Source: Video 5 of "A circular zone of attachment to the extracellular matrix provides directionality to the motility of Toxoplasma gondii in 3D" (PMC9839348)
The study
The authors embed T. gondii tachyzoites, a single-celled parasite that moves without cilia or flagella, in 3D extracellular matrix gels, film them live, and ask what forces they exert on their surroundings and which parasite proteins are involved.

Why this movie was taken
It is part of setting up a force mapping assay in which the whole matrix is fluorescent, instead of containing scattered beads. Wild-type parasites express tdTomato (red). The gel is 1.3 mg/ml fibrin labelled with Alexa Fluor 647 (shown green). Widefield fluorescence, 60x objective; for this type of experiment, stacks of 50 planes 0.5 µm apart were taken about every 1.6 s for 96 s. Single panel; the printed clock (h:min:s) runs from about 57.6 to 73.1 s. The parasite of interest is the one towards the bottom. Whether each frame is one plane or a projection is not stated. Scale bar 10 µm.

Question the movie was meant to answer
What, if anything, happens to the fibrin around the parasite over time, and where?

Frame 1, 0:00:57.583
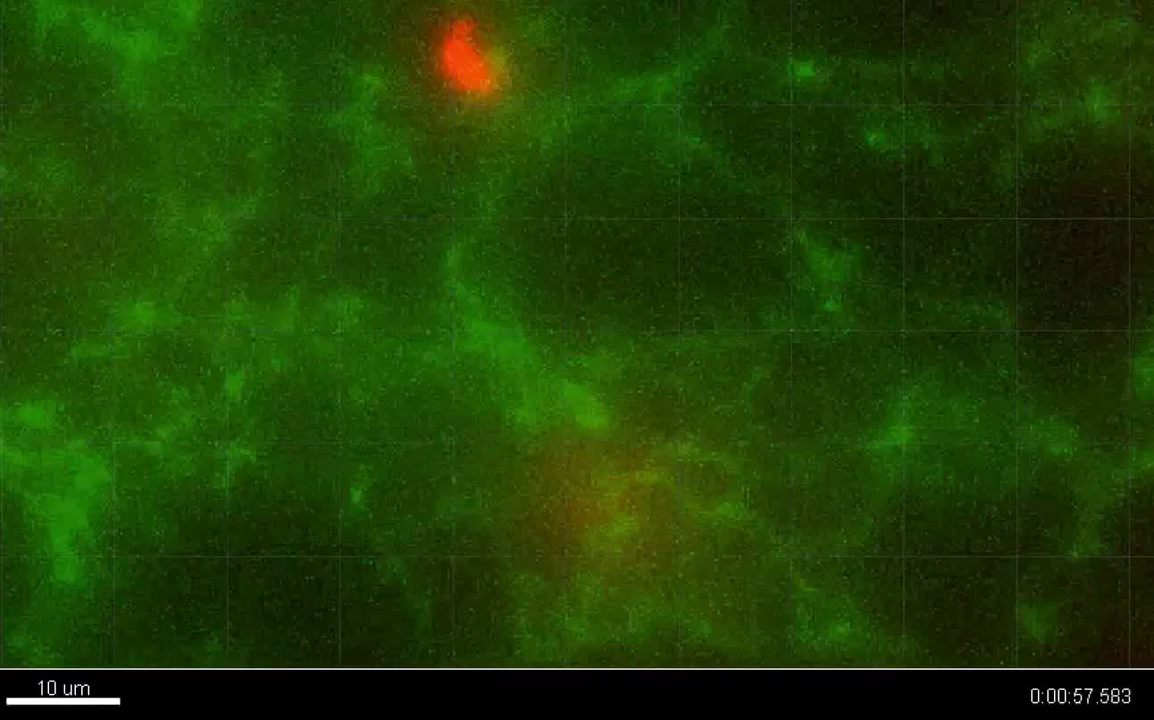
The tachyzoite of interest lies within a fibrin mesh but mostly outside the plane in sharp focus: its tdTomato appears only as a broad, faint haze, so its ends, heading and state of movement cannot yet be read. The second parasite, near the opposite edge of the field, is bright and compact, about 6-7 µm long, close to the size of a single tachyzoite.

From other work, tachyzoites glide using a myosin motor, MyoA, and short actin filaments beneath the plasma membrane. The motor is thought to drive surface adhesins, secreted from micronemes at the apical end, rearward; when these grip the matrix, the cell moves forward, typically along a corkscrew path in 3D gels. Any such grip should load the fibrin, which can deform and recoil, so labelling the whole matrix turns its texture into a displacement sensor.

Here the fibrin is uneven, with dense clumps and strands separating sparser regions, and one dense tract ends beside the parasite's haze. Fainter strands cross the haze itself. These are useful landmarks, but a single frame cannot distinguish fibrin gathered by the parasite from the gel's own unevenness, and the parasite may already have been moving before this point. Pulling, pushing or no effect all remain possible.

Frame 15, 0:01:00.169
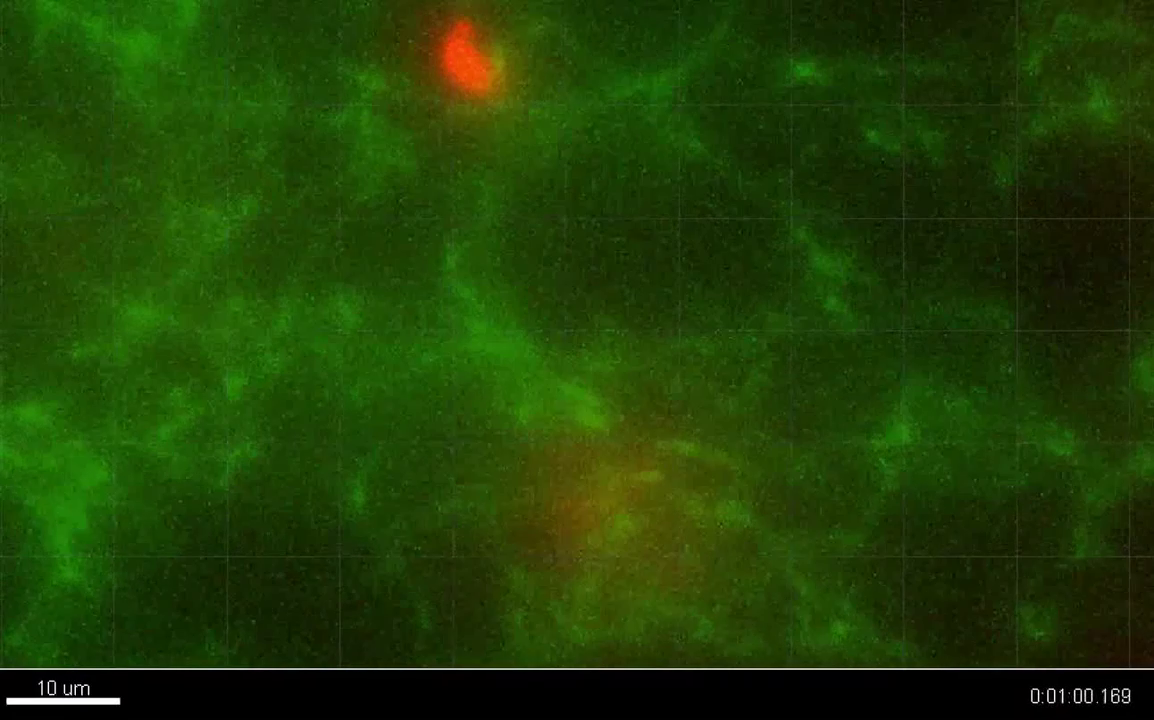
The fibrin beside the tachyzoite of interest shows small changes in strand shape, but no clear net pull or push. Strands crossing its tdTomato haze go from a curved, loop-like pattern to shorter, straighter streaks, and the end of the neighbouring dense tract looks more tapered. Its tip and the nearby clumps stay within about a micrometre of where they were. Straightening is what tension from a gripping parasite could produce, but fibrin far from either cell also changes texture, so a slight shift in depth or focus could explain part of it.

The parasite's haze is slightly stronger on one side, perhaps because the cell is turning or shifting in depth; its ends and heading are still unreadable. The changes arrive in steps about 1.5 s apart, matching the stack interval, so they are not evidence of jerky motor activity.

The second parasite stays in place, with no obvious displacement of the fibrin near it.

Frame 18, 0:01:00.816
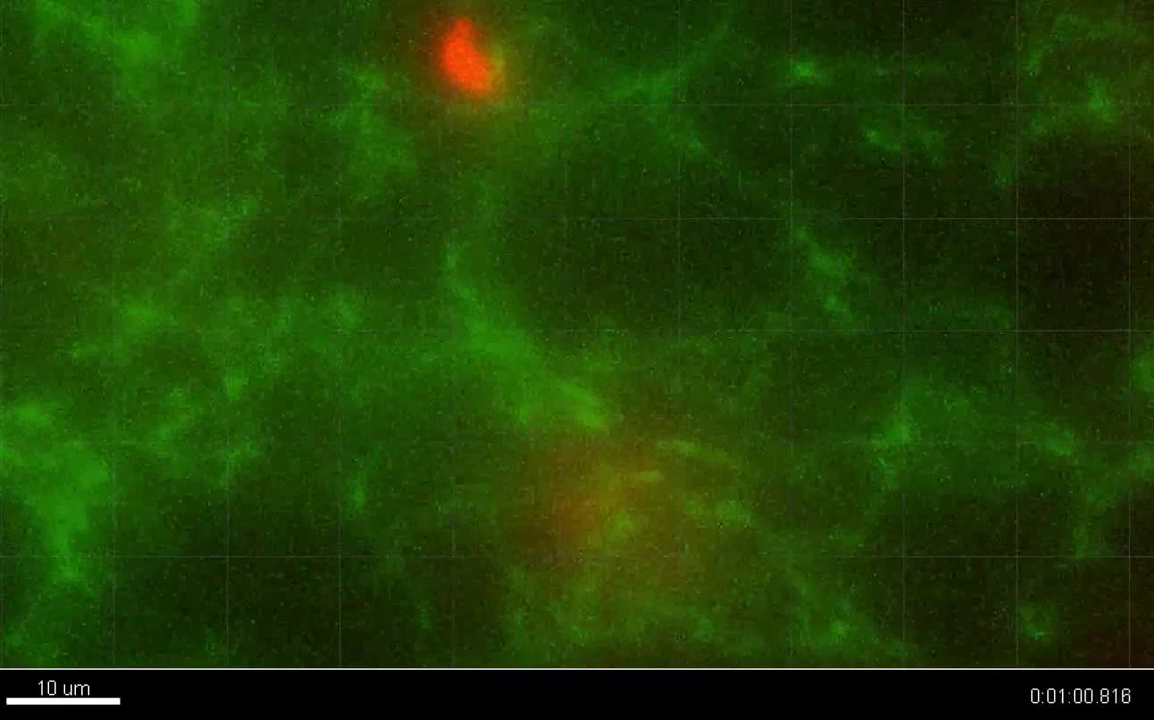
Neither the tachyzoite of interest nor the fibrin around it visibly changes over this 0.65 s. The dense tract still tapers to the same tip beside the parasite's tdTomato haze, the short straight strands across the haze keep their positions and shapes, and the haze is still stronger on the same side. The second parasite is also unchanged.

This is weak evidence that the parasite is resting. The interval is shorter than the roughly 1.6 s between stacks, so both frames may come from the same or nearly the same sample of the gel, and a brief pull and release could be missed. What can be said is that the straighter strand pattern noted earlier has not sprung back. That would fit fibrin held under steady tension, but equally fibrin under no load at all, so pulling, pushing and no effect all remain open.

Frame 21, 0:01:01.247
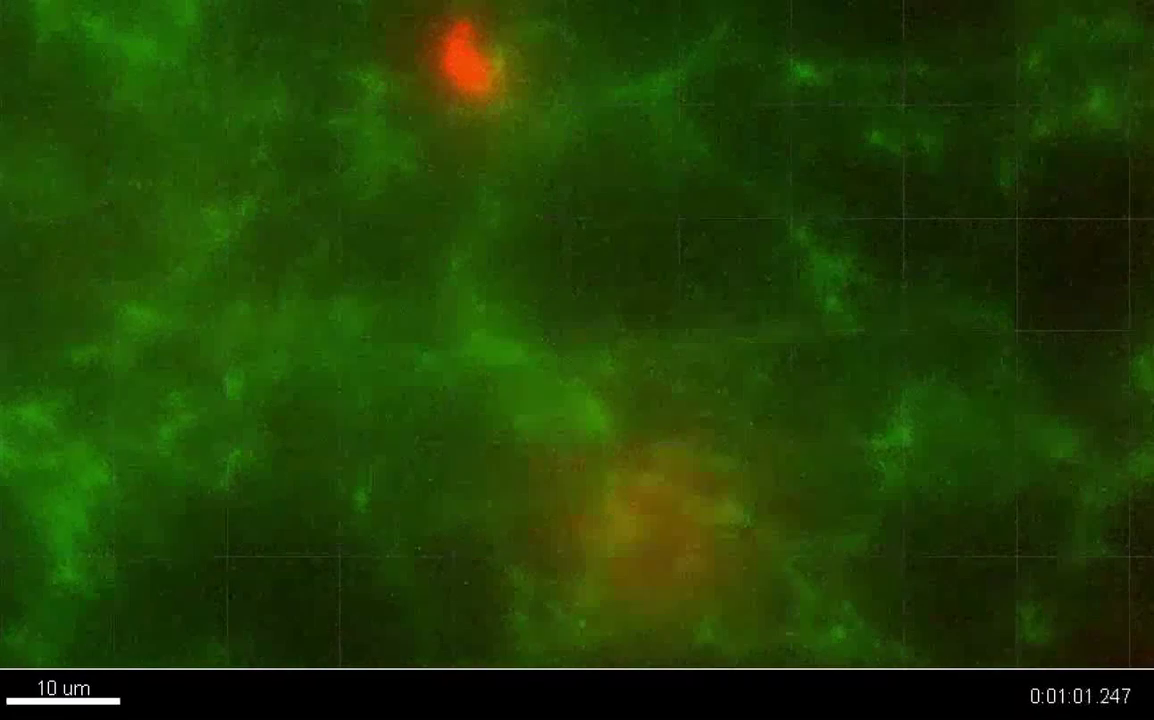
The tachyzoite of interest has changed position or orientation, and the fibrin nearest it moves slightly toward it. Its tdTomato signal is stronger and rounder, and its centre lies about 3 µm farther from the dense tract. The cell has probably glided, turned or come nearer to focus. Because the clock step is shorter than a stack interval, this change may have built up over as much as about 1.5 s, and blur prevents a reliable speed. It does show that the unchanged previous frame did not mean a resting parasite.

The short strands over the cell are softer but still in place. The end of the dense tract looks blunter and has shifted roughly 0.6-1 µm toward the cell. Fibrin out to about 25 µm moves inward by an average of only 0.1-0.2 µm, while fibrin beyond 40 µm does not. A shift that fades with distance is what adhesins loaded by MyoA would produce, but it is close to the limit of these blurred edges and the tract changes sharpness too. The second parasite and distant clumps hold their positions, which argues against the gel sliding sideways as a whole.

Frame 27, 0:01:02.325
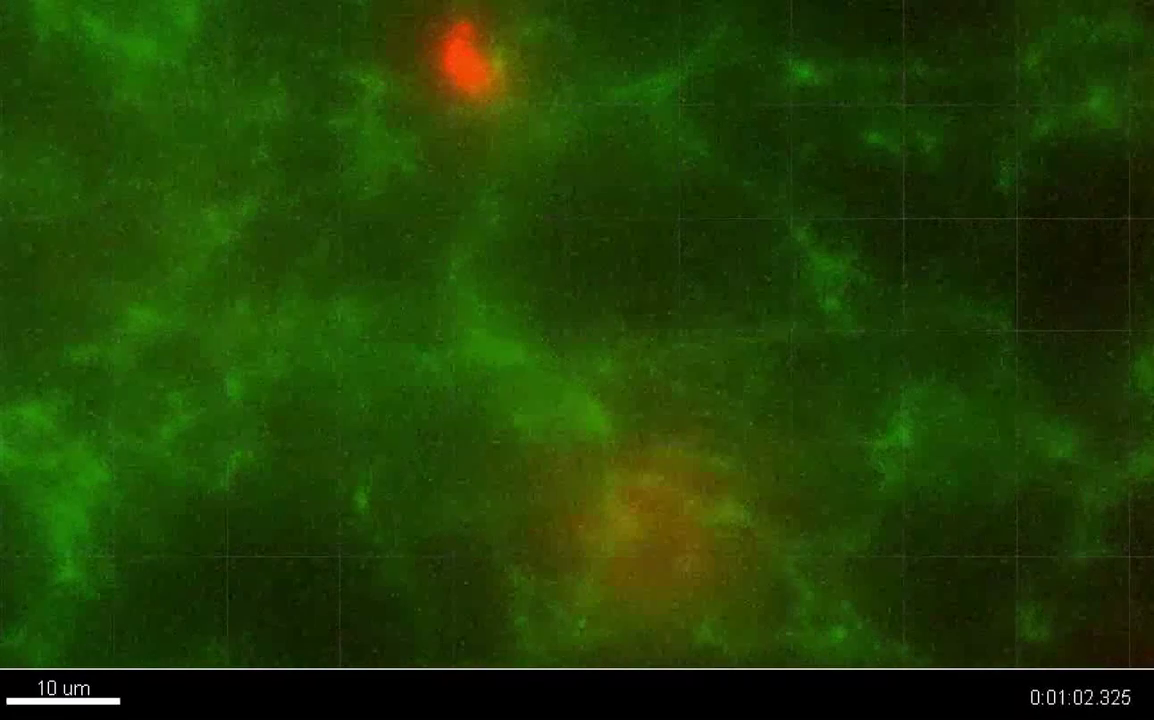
Neither the tachyzoite of interest nor the fibrin around it makes a clear move over this 1.1 s. The cell's tdTomato haze keeps its rounder shape and its place beyond the end of the dense tract. The tract keeps its blunt end at the same point, and the fibrin patch at the cell's far edge is still there. Slight differences in graininess and texture across the gel are no larger than image noise.

The arrangement seen in the last note has therefore not reversed, but the interval is still shorter than one stack cycle, so this may be the same sample of the gel shown again. Stillness here says little about whether MyoA is working or the adhesins are gripping. The fibrin could be held under steady load or be under none, and no recoil is visible to tell these apart. The second parasite and the fibrin near it are also unchanged.

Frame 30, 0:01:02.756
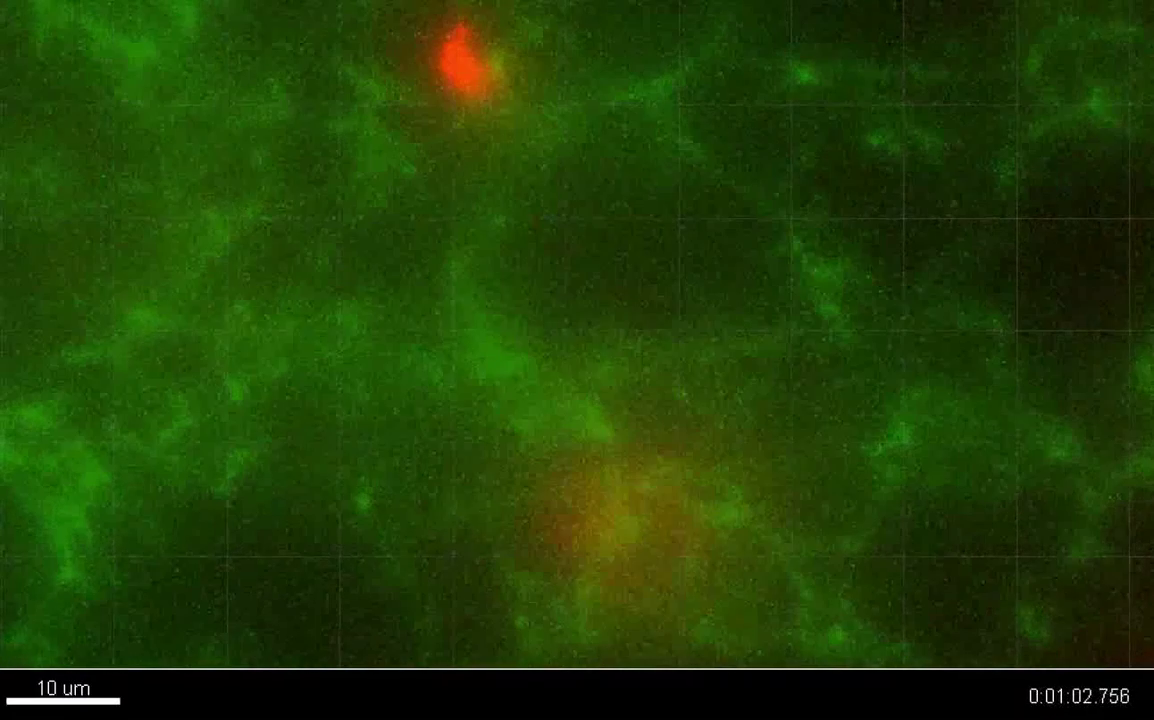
The tachyzoite of interest has shifted or turned again, and the fibrin on its tract side is moving toward it. The centre of its tdTomato haze comes back about 2 µm, with its strongest part on the flank below the end of the dense tract. This partly reverses the earlier swing, so that shift was not the start of steady travel away from the tract. Alternating sides would fit a corkscrewing or rocking cell, but a defocused parasite changing tilt or depth could look the same, so this is not a measure of gliding speed.

The dense tract thins partway along and moves toward the cell, by about 0.9 µm there and about 0.5 µm at its end. Strands on the far side of the neighbouring sparse region also come roughly 0.5 µm toward it. Averaged over all directions, the inward shift is 0.2-0.3 µm between 10 and 25 µm from the cell and close to zero beyond 40 µm, which favours a local pull through gripped fibrin over a slide of the whole gel. A patch near the middle of the haze was already there in earlier frames, so it is not newly gathered. Depth changes may still contribute, and the site of grip on the cell cannot be seen.

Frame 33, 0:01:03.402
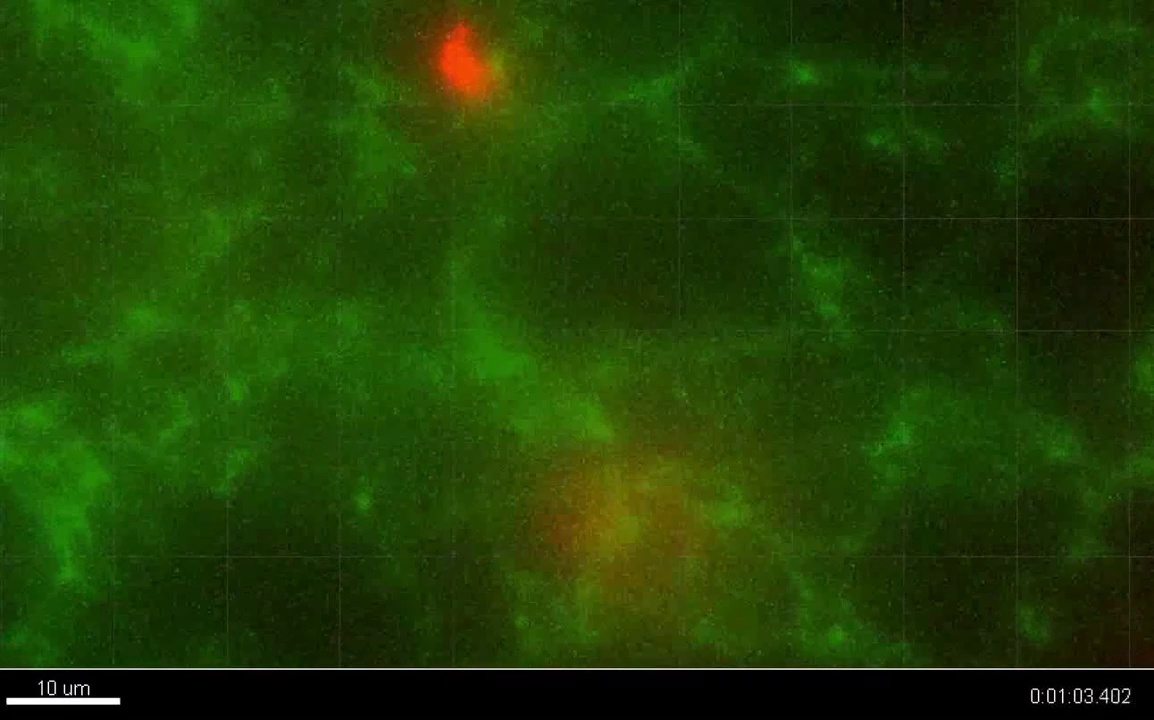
The tachyzoite of interest and its fibrin do not visibly change over this 0.65 s. The parasite's tdTomato haze is still strongest on the flank below the end of the dense tract, the compact fibrin patch still sits near the middle of the haze, and the tract keeps the slightly nearer position it reached in the last step. The second parasite and the distant clumps are unchanged too.

As in the earlier pauses, the interval is shorter than one stack cycle, so this is probably the same sample of the gel and not evidence that the cell has stopped. It therefore cannot show whether the tract is being held under load by gripping adhesins or was only shifted in passing. A tract that moved farther inward, or sprang back, while distant fibrin kept its place, would favour force from the parasite.

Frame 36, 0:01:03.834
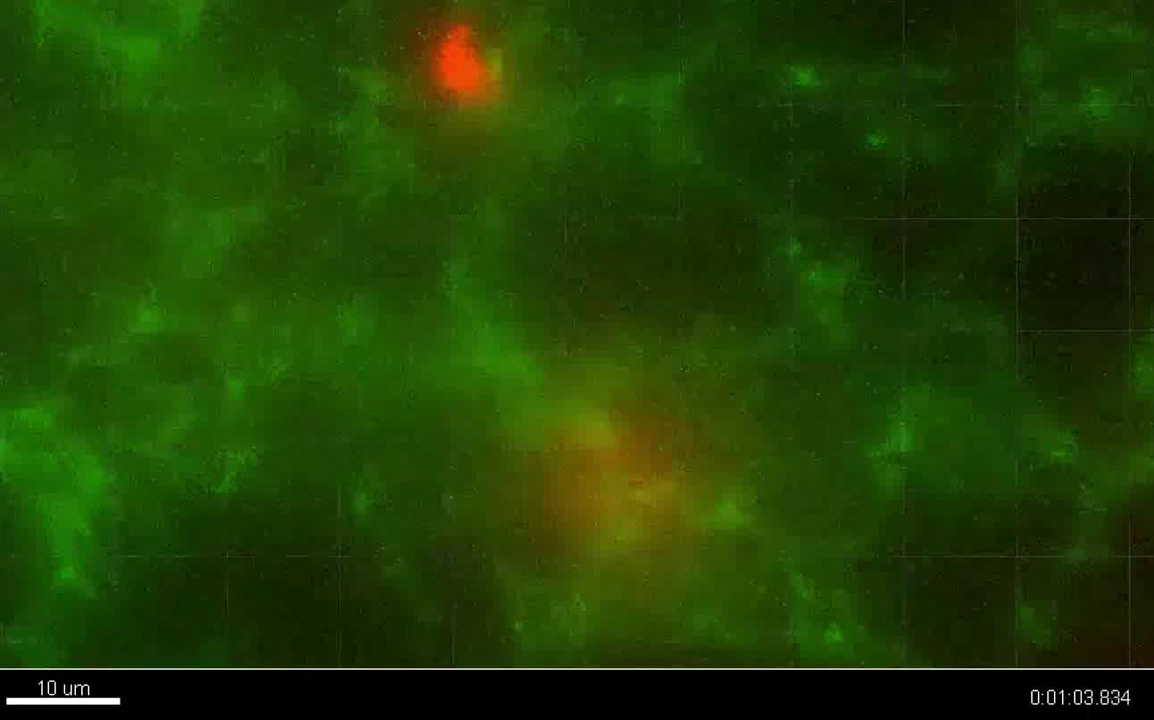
The tachyzoite of interest has shifted or turned toward the dense fibrin tract, and the tract is being drawn toward the cell at the same time. Its tdTomato haze is centred roughly 3-4 µm closer to the tract, and its strongest part now lies beside the tract's end. The shift fits a third reorientation in under 3 s, perhaps rocking or corkscrewing driven by MyoA, but a change in tilt or depth could also produce it.

The end of the tract moves about another 0.8 µm toward the cell, making roughly 1.5 µm since the start of the clip. Over the same period strands across the sparse region move diagonally toward the cell by a similar amount, while fibrin near the edges of the field moves only about 0.3 µm. Displacements from different sides point to the neighbourhood of the cell and shrink with distance. That is the pattern expected if adhesins grip the mesh and haul it inward, and it is hard to get from a focus change or from the whole gel sliding. The clump on the opposite flank moves much less, so the pull is lopsided. Distant fibrin is blurred too, partly from compression, so fine strand changes are unreliable. The second parasite shifts by well under 1 µm.

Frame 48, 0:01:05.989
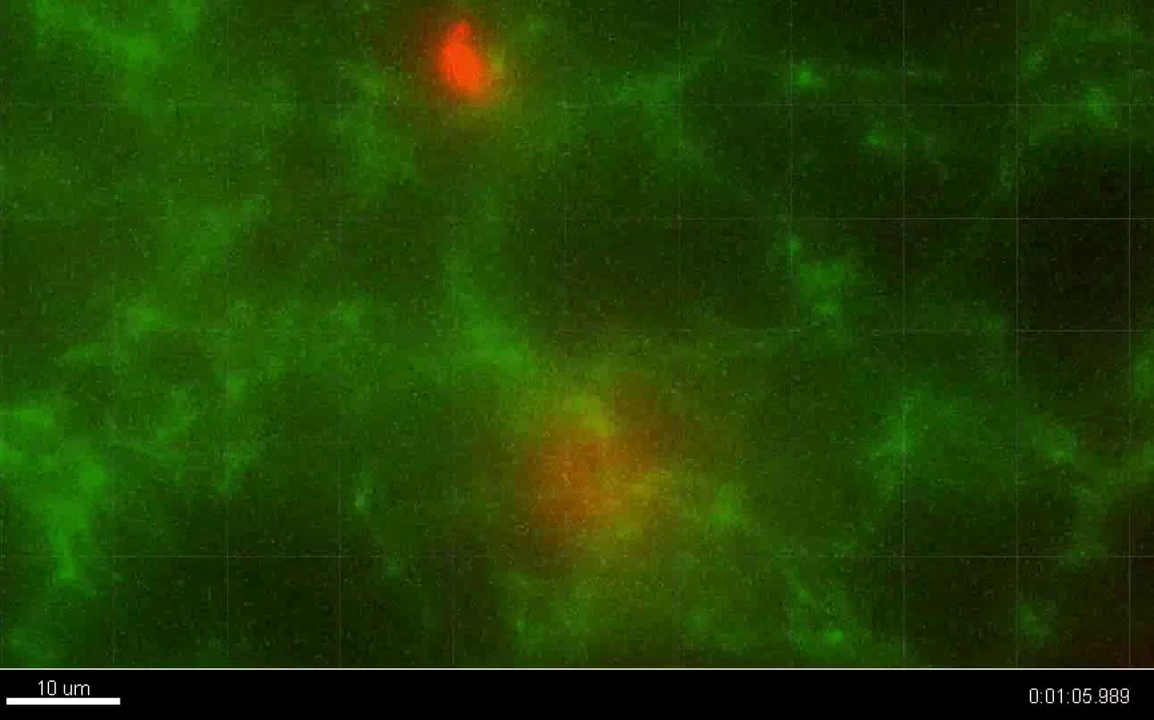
The tachyzoite of interest redistributes or turns once more, and the end of the dense tract slips back from it. In a single step between two still periods, the strongest part of the cell's tdTomato haze moves about 4-5 µm to lie below the tract's end, while the haze as a whole shifts only about 2 µm. A tachyzoite about 7 µm long that tilts or rotates in place would fit this better than one gliding away, but its outline is still unreadable.

The fibrin patch that now looks compact and curved beside the bright lobe is the end of the dense tract itself. It returns about 1 µm away from the cell, undoing part of its earlier inward shift, while fibrin farther off hardly moves. Strands let go by adhesins, or carried back as the cell turns, could recoil like this. Because the whole gel sharpens at the same step, largely a compression refresh, some of the apparent return could come from a clearer edge. The rest of the mesh keeps most of its inward shift, so any release is local. The second parasite remains in place.

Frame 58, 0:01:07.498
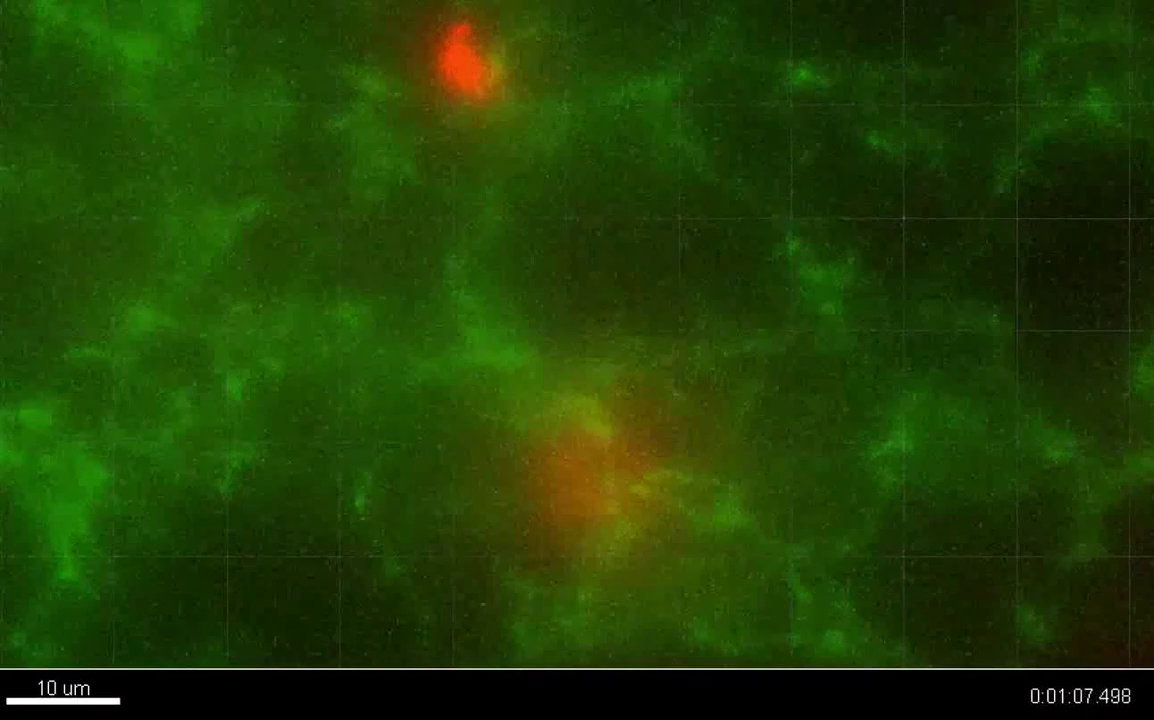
The fibrin beside the tachyzoite of interest becomes more strand-like while the cell itself holds the same place. In one step midway through the interval, the diffuse signal on the flank away from the dense tract resolves into thin streaks running from the parasite's tdTomato haze to the nearby clump. The haze keeps its strong lobe below the tract's end and its weaker lobe beyond, with the curved end of the tract still indenting one side and the streaks meeting the other.

Fibrin therefore reaches the cell from two sides, which would give adhesins something to pull on in both directions. No pull is added in this step, however: the tract's end and the clump stay within about 0.2 µm, and fibrin around the cell shows no average movement toward or away from it. The streaks were already faintly present, so a slight change in depth or compression could sharpen them. The second parasite remains in place. This looks like a pause in both cell movement and matrix displacement, although steady tension would not be visible.

